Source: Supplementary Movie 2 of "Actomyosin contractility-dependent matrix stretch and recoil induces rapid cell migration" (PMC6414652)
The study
The authors electrospin synthetic dextran methacrylate fibres, coated with the adhesive peptide cRGD, over wells so that the fibre sheet hangs free. They set fibre alignment and stiffness independently, and test how each affects the migration of single cells. Cells cannot degrade these fibres.

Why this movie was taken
It gives a closer view of cells and fibres together than the earlier tracking movies. NIH3T3 mouse fibroblasts are filmed by confocal fluorescence (32x) in aligned matrices of low (soft), intermediate or high (stiff) stiffness. Matrix fibres are cyan, cytoplasm magenta and the nucleus white (listed as yellow in the file description). Clips play one after another, each with a label below giving stiffness and the authors' migration category. A clock is printed at top left; it probably reads hours:minutes and restarts with each clip. Fluorescence imaging used 10 min intervals. Scale bar 50 µm.

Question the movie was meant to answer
How do the cell body, its nucleus and the surrounding fibres move over time, and does this differ with matrix stiffness?

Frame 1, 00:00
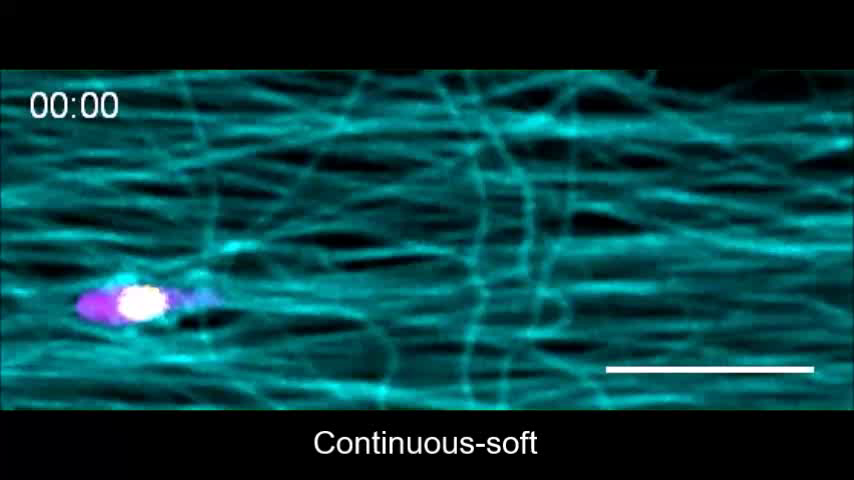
A single NIH3T3 fibroblast sits in a suspended sheet of soft, mostly parallel dextran methacrylate fibres, and it has only these strands to grip. Fibroblasts on such fibres normally bind the cRGD peptide through integrins, extend actin-driven protrusions along the strands, and pull with actomyosin. The nucleus, the largest and stiffest organelle, must then be drawn forward as the rear lets go. Because this cell cannot digest the fibres, it can only follow, squeeze between or displace them. Soft fibres should bend and stretch under its pull, so traction may go into moving the matrix as well as the cell; the clips test how that balance shifts with stiffness. The authors class this cell as "continuous", presumably meaning steady travel.

At the start the cell is compact and already polarised along the fibre axis, about 35 µm long. Its cytoplasm is thick on one side of a roughly 12 µm nucleus and tapers on the other into a faint process lying along the fibres. That process is probably the leading protrusion, but a still frame could equally show a retracting tail. A few fibres cross the aligned ones, some of them wavy and so probably slack, and they will serve as natural markers of matrix displacement. No clear inward bowing of fibres toward the cell is evident yet.

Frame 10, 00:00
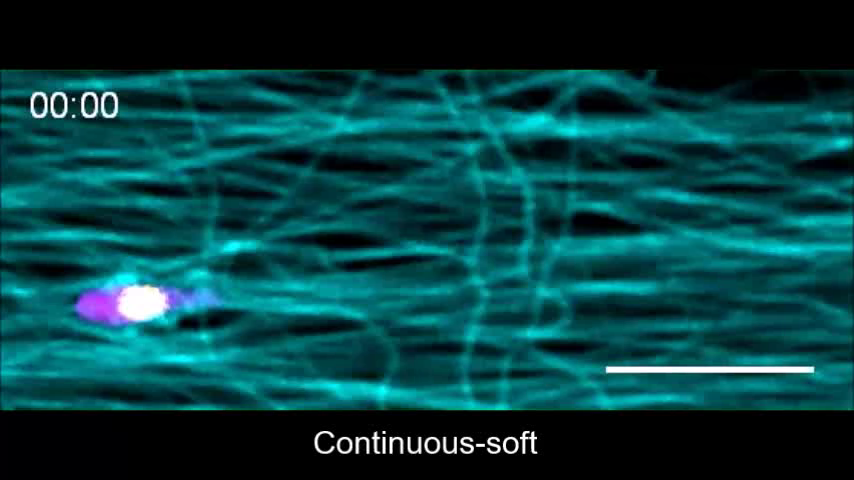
The fibroblast and its fibres have not changed: the clock still reads 00:00, so this is the same time point held on screen. It says nothing about whether the cell is pausing, and the direction of travel remains open.

The cell may already have drawn some matrix toward itself before filming began. Fibre signal is brighter in small patches right against the cell beside the nucleus, and a strand near the thin process dips toward the cell. Soft strands gathered by actomyosin pulling through integrin–cRGD contacts would look like this, but so would a chance crossing of fibres or strands pushed aside by the bulky nucleus. If the cell made these patches, they should travel with it or relax once it leaves; if they were there already, they should stay put.

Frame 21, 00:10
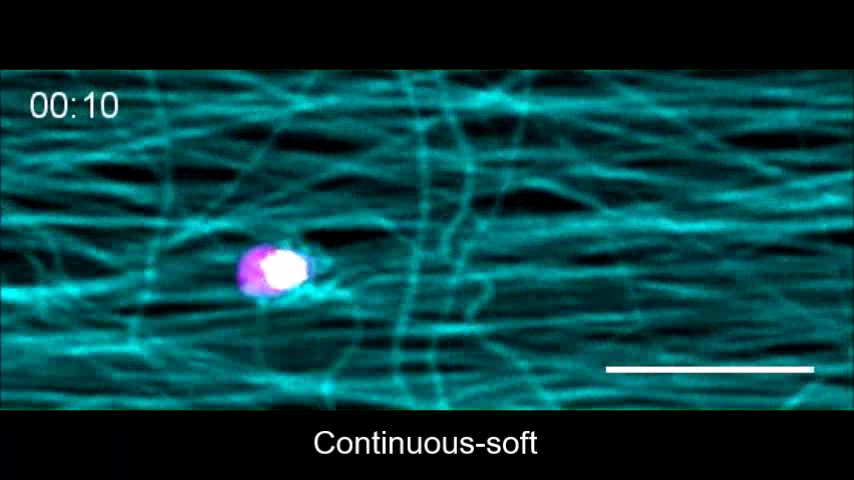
The fibroblast has pulled in its soft matrix and then jumped forward, releasing the strands behind it. By 00:05 it has drawn fibres into a dense, inward-bent cuff, as integrin-mediated actomyosin pulling would, while its nucleus comes level with a crossing strand. By 00:10 the nucleus is about 30 µm past that strand, the cuff has opened, and slack, curled fibres lie behind. The gathered patches were therefore largely cell-made, and the thin process was leading.

Because the whole sheet shifted about 12 µm backward in the first step, I judged travel against fibres. The nucleus gains about 21 µm in that step and about 25 µm in the second, so the release adds only a little to an already fast pull. The second step leaves the cell rounded, about 17 µm long, without its process, its nucleus at the front. Rear adhesions probably let go, so contraction, perhaps helped by recoil of stretched fibres ahead, pulled body and nucleus forward together; contraction alone could suffice. The clock's 5 min steps match the study's other close-up movies, whereas its overview movie steps by 10 min, so the pace of roughly 4 to 5 µm per minute is probably real.

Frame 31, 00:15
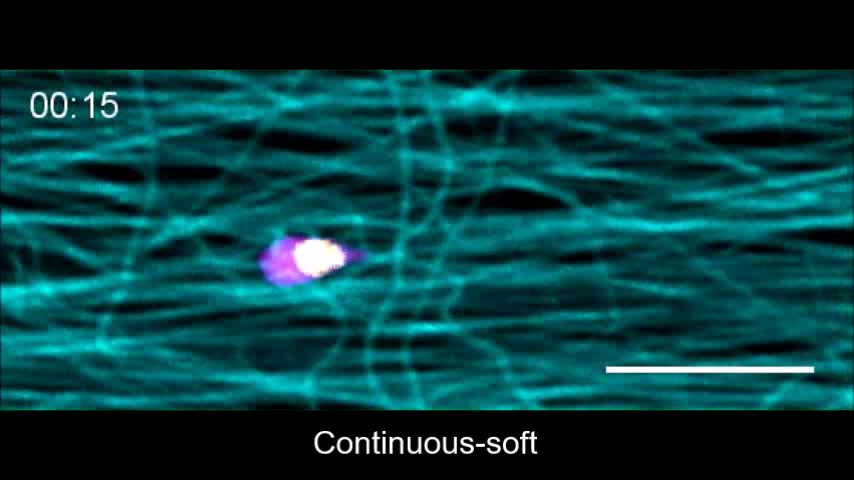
The fibroblast has switched from retracting back to reaching, regrowing a pointed process at its front and gripping the strands ahead while its body keeps moving the same way. Its nucleus advances about 12 µm relative to the nearest crossing strand ahead, roughly half the previous step; the whole sheet shifted about 4 µm backward. The front gains more than the rear, so the cell lengthens from about 17 to 26 µm.

The new tip meets a fibre running straight to that crossing strand, and the next crossing strand now bends a few micrometres toward the cell. Renewed integrin-mediated pulling through the tip would do this, though actin and adhesions are unlabelled. The strands bunched under the front at 00:10 have spread out, and some behind have moved slightly backward, as released fibres would. The nucleus stays forward and tapers slightly toward the tip, probably drawn or squeezed forward, although its saturated signal makes shape a weak guide.

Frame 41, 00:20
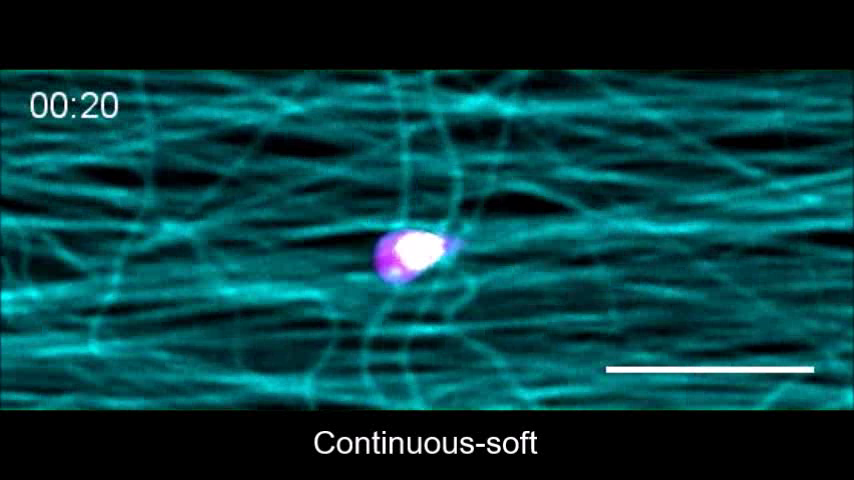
The fibroblast has hauled itself up to the strands it had just gripped, completing a second reach-then-pull cycle. Against a nearly stationary sheet, its nucleus advances about 24 µm, close to the earlier jump and twice the reaching step between them. The rear gains slightly more than the front, shortening the cell from about 25 to 21 µm. The spacing between nucleus and tip barely changes while the cytoplasm behind the nucleus shrinks, as expected if rear adhesions release and actomyosin draws the back in.

The nucleus is now crossing the first crossing strand: its centre has passed that line while its rear part still overlaps it, and the strand is not visibly dragged along. These soft strands so far seem to offer little barrier; whether the cell is going over, under or between them is unclear. The second crossing strand has lost its backward bend and straightened forward near the tip. This supports the bend being elastic and cell-made, probably relaxing as the cell closed the distance, though the arriving cell may also have pushed it. A short tip remains, so polarity persists.

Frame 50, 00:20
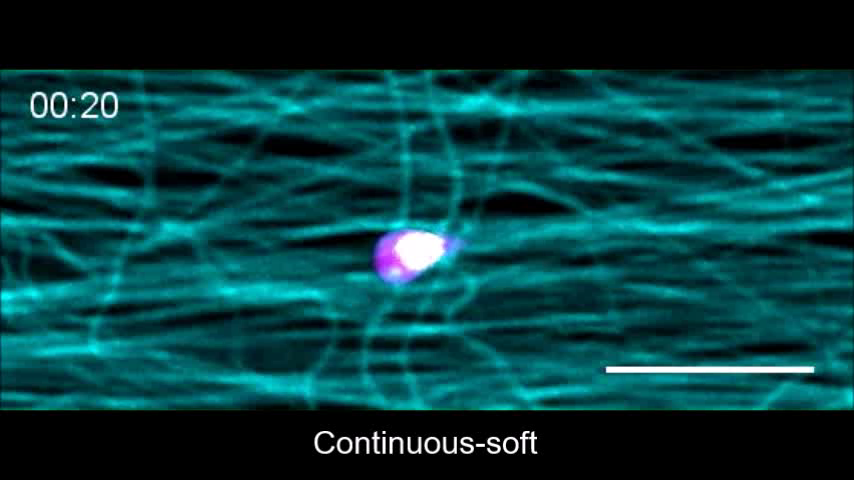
The fibroblast and its soft matrix have not changed, because the clock still reads 00:20 and the same time point is being held. This is not evidence of a pause, nor that the forward pull has ended.

The held view does show how the cell sits among its strands. With the nucleus still partly over the first crossing strand, the low-barrier reading remains provisional. The crossing strands look fairly straight where they reach one flank of the cell but curved on the other, where one is folded near the tip. Uneven tension could explain this, perhaps from slack left by earlier pulling, but the strands could also have been deposited wavy. If the cell is loading them, their curvature should change as its rear clears; if they were made that way, it should persist.

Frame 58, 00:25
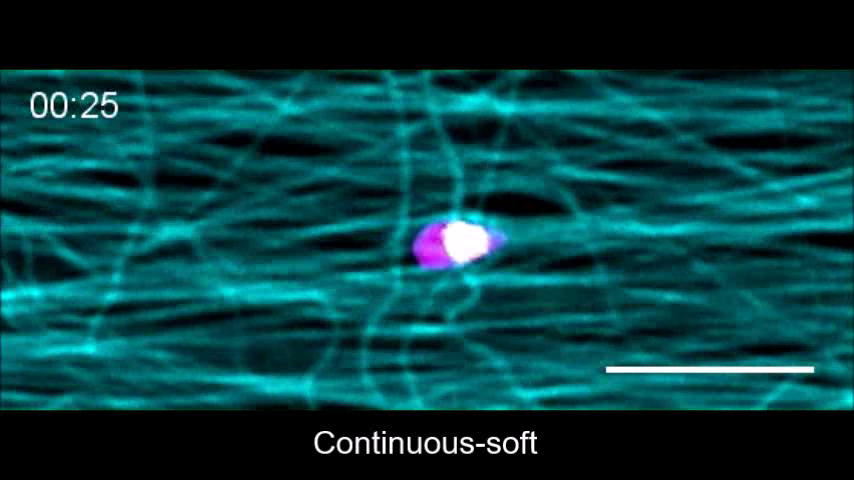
The fibroblast now glides forward almost as a rigid unit, with front, nucleus and rear advancing about 9 to 11 µm together against a nearly stationary sheet. Its length stays near 22 µm, so adhesion at the front and release at the rear are probably balanced. The notes' reach-then-pull cycle therefore needs loosening: the uneven step size continues, but this shorter step comes without lengthening.

The rear has just cleared the first crossing strand, which remains continuous and close to its old position, strengthening the view that it was a weak barrier. Its lower curve and the folded strand nearby persist, favouring slack or deposited waviness over current loading, although the fold still lies close to the cell.

The nucleus has reached the second crossing strand. Fibres look brighter against its front flank, and an arched strand ahead bends more steeply, as local integrin-mediated pulling could cause; pushing by the advancing nucleus is the alternative.

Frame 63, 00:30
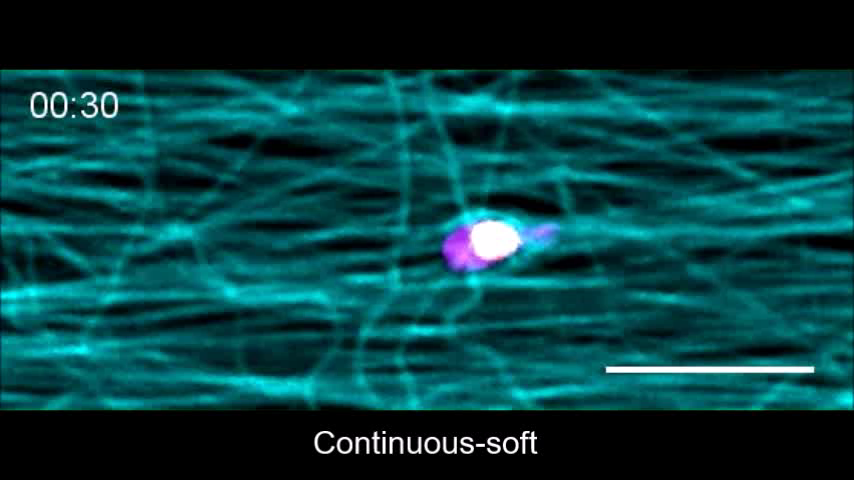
The fibroblast is reaching again: its tip advances about 13 µm while nucleus and rear gain only about 7 µm, stretching the cell from about 23 to 28 µm. Almost all the added length lies between nucleus and tip, as a thin process along the aligned strands. Actin-driven protrusion is therefore probably outpacing contraction, restoring the reach phase after the previous glide, although the body never stops.

The soft matrix is being gathered around the front. Fibres form a brighter rim along the nucleus, the gap beside its leading flank narrows, and the arched strand ahead has steepened and shifted a few micrometres back toward the tip. Nuclear pushing would not move that strand backward, so integrin-mediated pulling through the process is now the better reading, though the contacts are unlabelled.

The second crossing strand now runs straighter and slants forward to the cell, as if tugged or carried along. The folded strand keeps its shape, again suggesting slack or deposited waviness.

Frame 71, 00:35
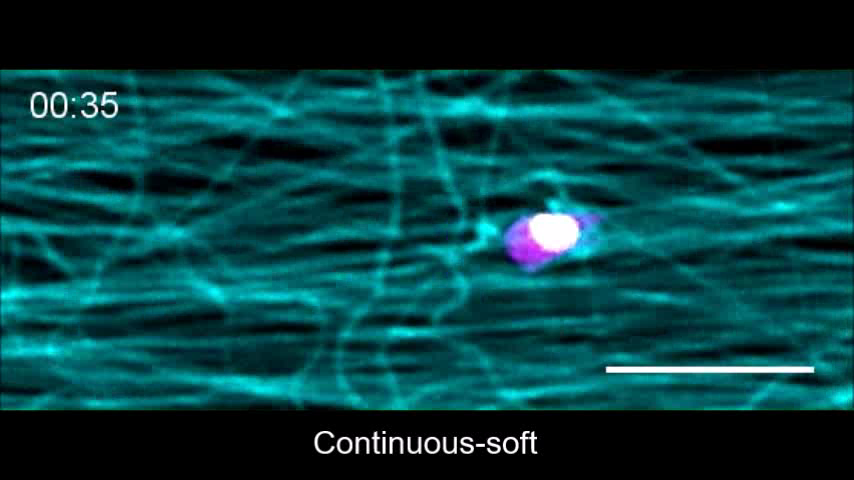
The fibroblast has cashed in its last reach with another pull. Against fibres that shifted slightly backward, nucleus and rear advance about 16 to 17 µm while the tip gains only about 12 µm, shortening the cell from about 28 to 23 µm. The process ahead of the nucleus takes up the shortening, so front adhesions probably held while actomyosin drew the body up and the rear let go.

Behind the freed rear, the matrix bears the cell's imprint. A bright, curled knot now lies where fibres had rimmed the nucleus, probably strands gathered and then dropped, though a thin tether to the cell cannot be excluded. The second crossing strand has been cleared but keeps its forward slant, so recoil here is incomplete, unlike the earlier opening of the cuff. The folded strand keeps its curve now the cell has left, strengthening slack or deposited waviness.

The arched strand's leg now meets the nuclear flank in a bright spot, and fibres brighten around the front, so fresh matrix is being gathered by pulling, pushing or both.

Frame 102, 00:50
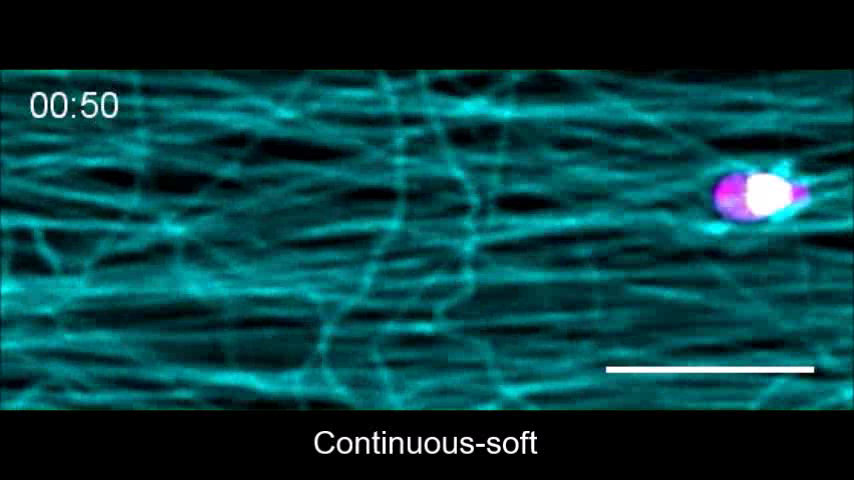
The fibroblast keeps travelling without a pause, its nucleus advancing about 50 µm in 15 min, close to two cell lengths. By 00:40 it has moved about 15 µm as a unit, with little change in length. By 00:45 a distinct process extends ahead of the nucleus and the cell reaches about 28 µm. By 00:50 nucleus and rear have surged about 20 µm (slightly less against the forward-drifting sheet), shortening it to about 23 µm. Reach and pull therefore ride on steady motion, probably because rear adhesions release promptly.

Soft fibres form a cuff that seems to renew as the cell moves. They brighten along both flanks, and an oblique strand ahead bends back a few micrometres toward the tip at 00:45, favouring traction over nuclear pushing.

Behind it, the knot has unravelled by 00:40, and the second crossing strand has since straightened. The last note's incomplete recoil was thus only delayed; the fold has also largely opened, leaving a lower hook, so deposited waviness explains only part of it.

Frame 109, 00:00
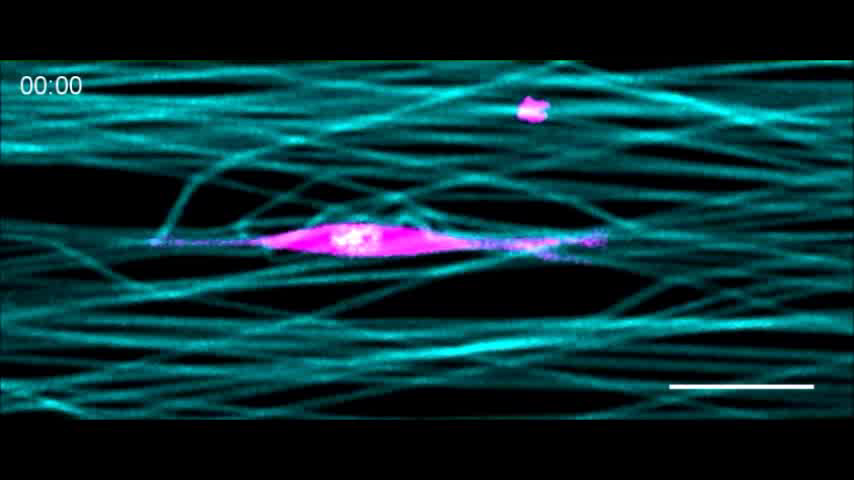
This is a new cell in a new sheet: the clock has restarted, so nothing here continues the soft cell's journey, and with no label shown yet its stiffness is unknown.

This fibroblast is anchored and stretched rather than compact. It spans about 160 µm, roughly seven times the previous cell's final length, with a spindle-shaped body around the nucleus and a thin process at each end, one of them forked where strands meet. Such a cell probably holds integrin–cRGD contacts at both ends, so actomyosin tension would be balanced between them instead of released promptly at a rear. A long trailing tail is equally possible, so its direction is open.

The matrix may already be loaded. One strand turns sharply down to the unforked tip, and others angle into the flank, as pulling would cause, though deposited crossings could look alike. These kinks should shift or relax if the cell made them. The small separate piece of cytoplasmic signal shows no clear nucleus and may be a fragment or part of another cell.

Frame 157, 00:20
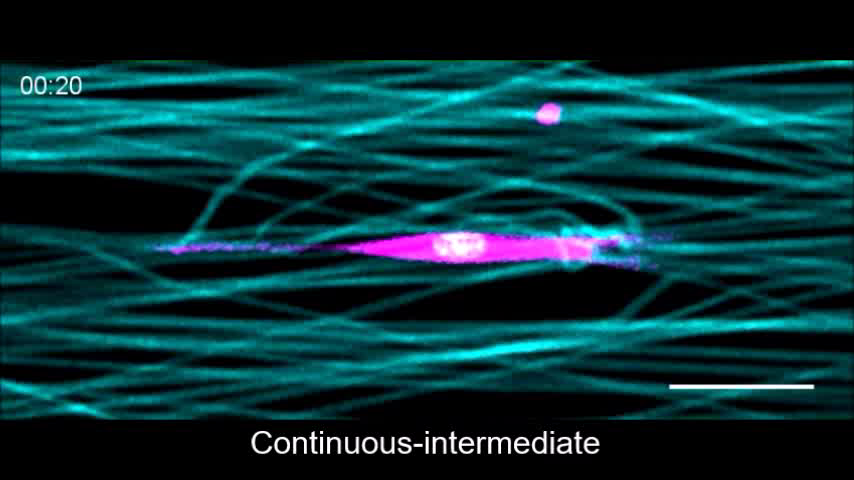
The fibroblast, now labelled "continuous-intermediate", is moving toward its forked end, which settles the direction left open earlier. Its nucleus advances steadily, about 7 to 11 µm per 5 min step, or roughly 30 µm overall after allowing for sheet drift, without the soft cell's larger jumps.

One branch reaches about 18 µm ahead by 00:05, then shortens by 00:10 as the strand near it bends sharply inward. Fibres then bunch and curl around the front at 00:15 to 00:20. This order suggests grip followed by actomyosin traction, since the nucleus is far behind and cannot have pushed them. Cytoplasm fills the front process as the body follows.

The thin tail hardly moves while its body end leaves it, stretching it from about 40 to nearly 70 µm, so rear contacts probably persist. Its steep strand bends less sharply and shifts forward, perhaps as loading there changes. Tented strands beside the nucleus are carried forward, then flatten by 00:15, so those kinks were at least partly cell-made.

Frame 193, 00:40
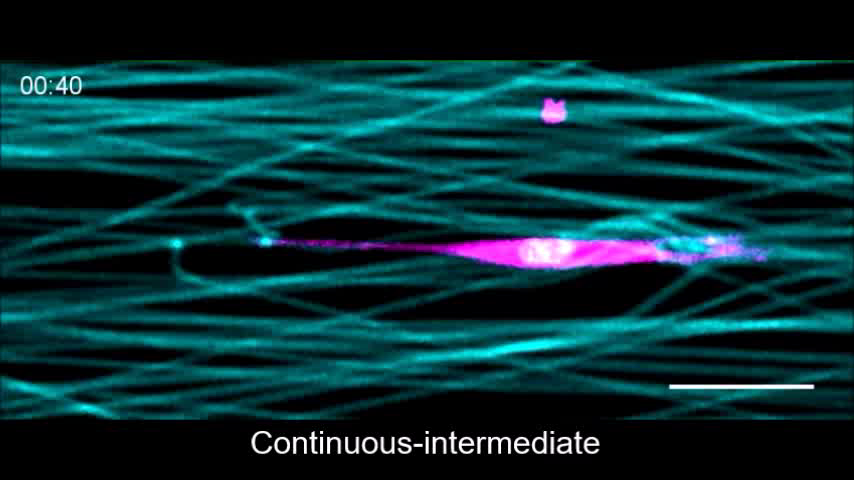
The fibroblast has let go at the rear while its nucleus keeps advancing steadily, about 30 µm in 20 min at 5 to 10 µm per step. The tail tip, nearly fixed before, slides forward about 11 µm by 00:25 and a further 17 µm by 00:30, then slows. The steep strand swings away and straightens, so its kink was largely cell-made elastic strain. Integrin contacts there probably failed under tension.

Release does not collapse the tail. Its tip slows near a hooked strand, which becomes a bright bead beside it by 00:40, suggesting that it has caught on the next strand. Behind it, another strand curls up and ends in a bright dot, perhaps slack recoil, a broken end or a segment turned out of plane.

At the front, one branch extends about 17 µm by 00:25 and the other about 20 µm by 00:30. Fibres loop beside them, then flatten along the process by 00:40. The cell stays about 170 to 185 µm long, so front advance and rear slippage roughly balance, without the soft cell's surges.

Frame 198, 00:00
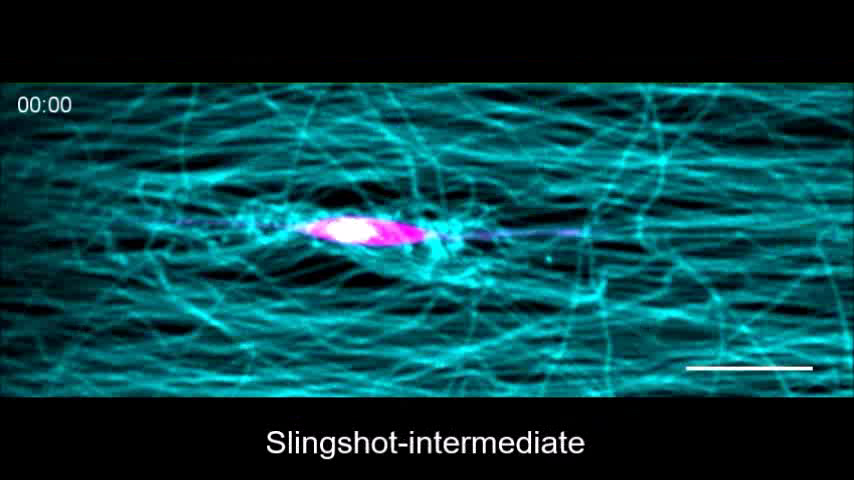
This is a different fibroblast in another intermediate-stiffness sheet, so nothing here continues the previous cell. The authors' "slingshot" label suggests that tension builds and is suddenly released, but no release is visible yet.

The fibroblast appears to be contracting against matrix on both sides. Its thick body, about 50 µm long, lies between two tangles of bright, curled fibres, and strands arch around open gaps beside it. Traction through integrin–cRGD contacts would gather fibres this way; earlier passage of the cell or uneven deposition could contribute.

Very thin processes continue through both tangles, giving a span of roughly 165 µm. One ends at a crossing strand about 60 µm from the body, a likely anchor, though that strand is not clearly bent toward the cell. The nucleus sits off-centre, away from that process, but this does not settle direction. If tension is stored, one end should detach abruptly, the body should jump and the tangles should loosen. Since the last cell was also intermediate, stiffness category alone cannot dictate migration mode.

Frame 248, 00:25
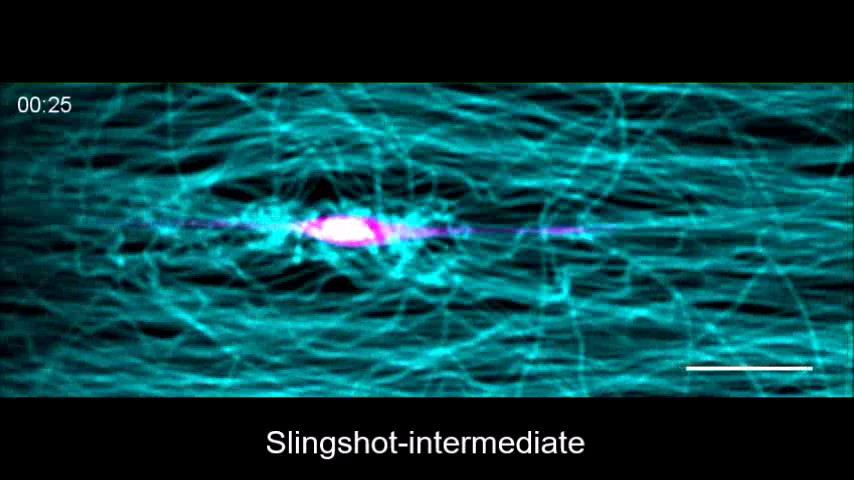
The fibroblast is still loading its matrix, and no slingshot release has occurred. Its nucleus edges forward about 5 µm by 00:10 and then slips back, while strands beside the longer process come roughly 10 to 14 µm closer to it. Strands on the opposite side keep nearly the same distance overall. Strands far beyond the longer process also shift toward the cell, more along the cell's axis (about 20 µm) than to either side (about 10 to 14 µm). A whole-sheet drift would not be graded in this way, so integrin-mediated actomyosin traction is probably drawing in a broad stretch of sheet, although drift in the same direction contributes from 00:15.

The longer process is becoming the likely front. Cytoplasm brightens near its end by 00:05. Its tip at first stays in place while the crossing strand is drawn back under it, then extends about 10 µm, so it lies about 14 µm beyond the strand by 00:20 and nearly 30 µm beyond by 00:25. The strand was therefore a waypoint that the cell reeled in, not a fixed end anchor. Meanwhile the thick body shortens by roughly a quarter and tapers through the adjacent tangle, as though cytoplasm is moving forward while the nucleus stays behind.

Both tangles remain dense against the body and the opposite process persists, so rear contacts probably still hold.

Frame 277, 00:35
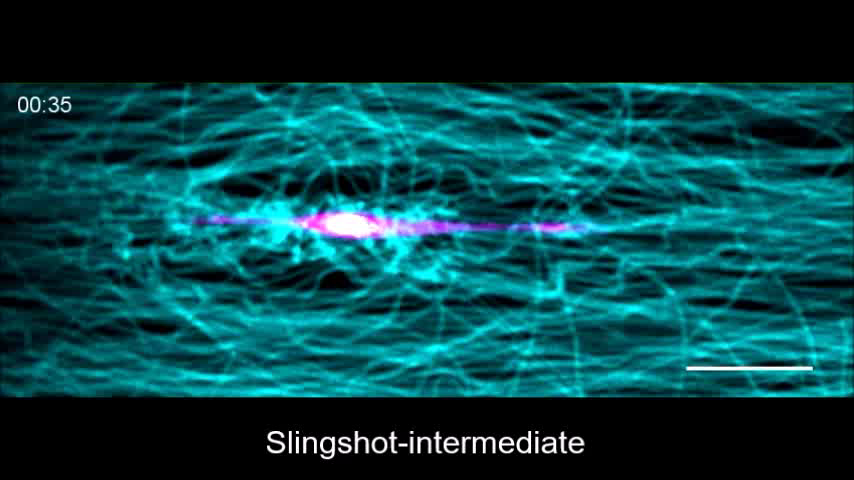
The fibroblast has begun withdrawing its rear process, but it has not let go with a slingshot jump. The rear tip, too faint at 00:25 to place exactly, draws in by perhaps 5 to 20 µm by 00:30 and about 12 µm more by 00:35, and the process brightens as though cytoplasm is gathering in it. The nucleus gains only 2 to 4 µm. Contacts at the far tip have therefore slipped or detached, but the dense tangle behind the nucleus has not loosened and probably still restrains it.

Strands beside the retracting tip shift about 4 to 6 µm toward the cell by 00:30, while the front crossing strand and nearby hooked strand come back 2 to 3 µm. This converging motion from both ends favours actomyosin contraction over sheet drift, and suggests the withdrawing rear still drags some matrix.

The front tip stops extending and slips back slightly, yet cytoplasmic signal strengthens along the process, probably as cytoplasm fills it. The cell may be shifting its contents forward before the nucleus can follow.

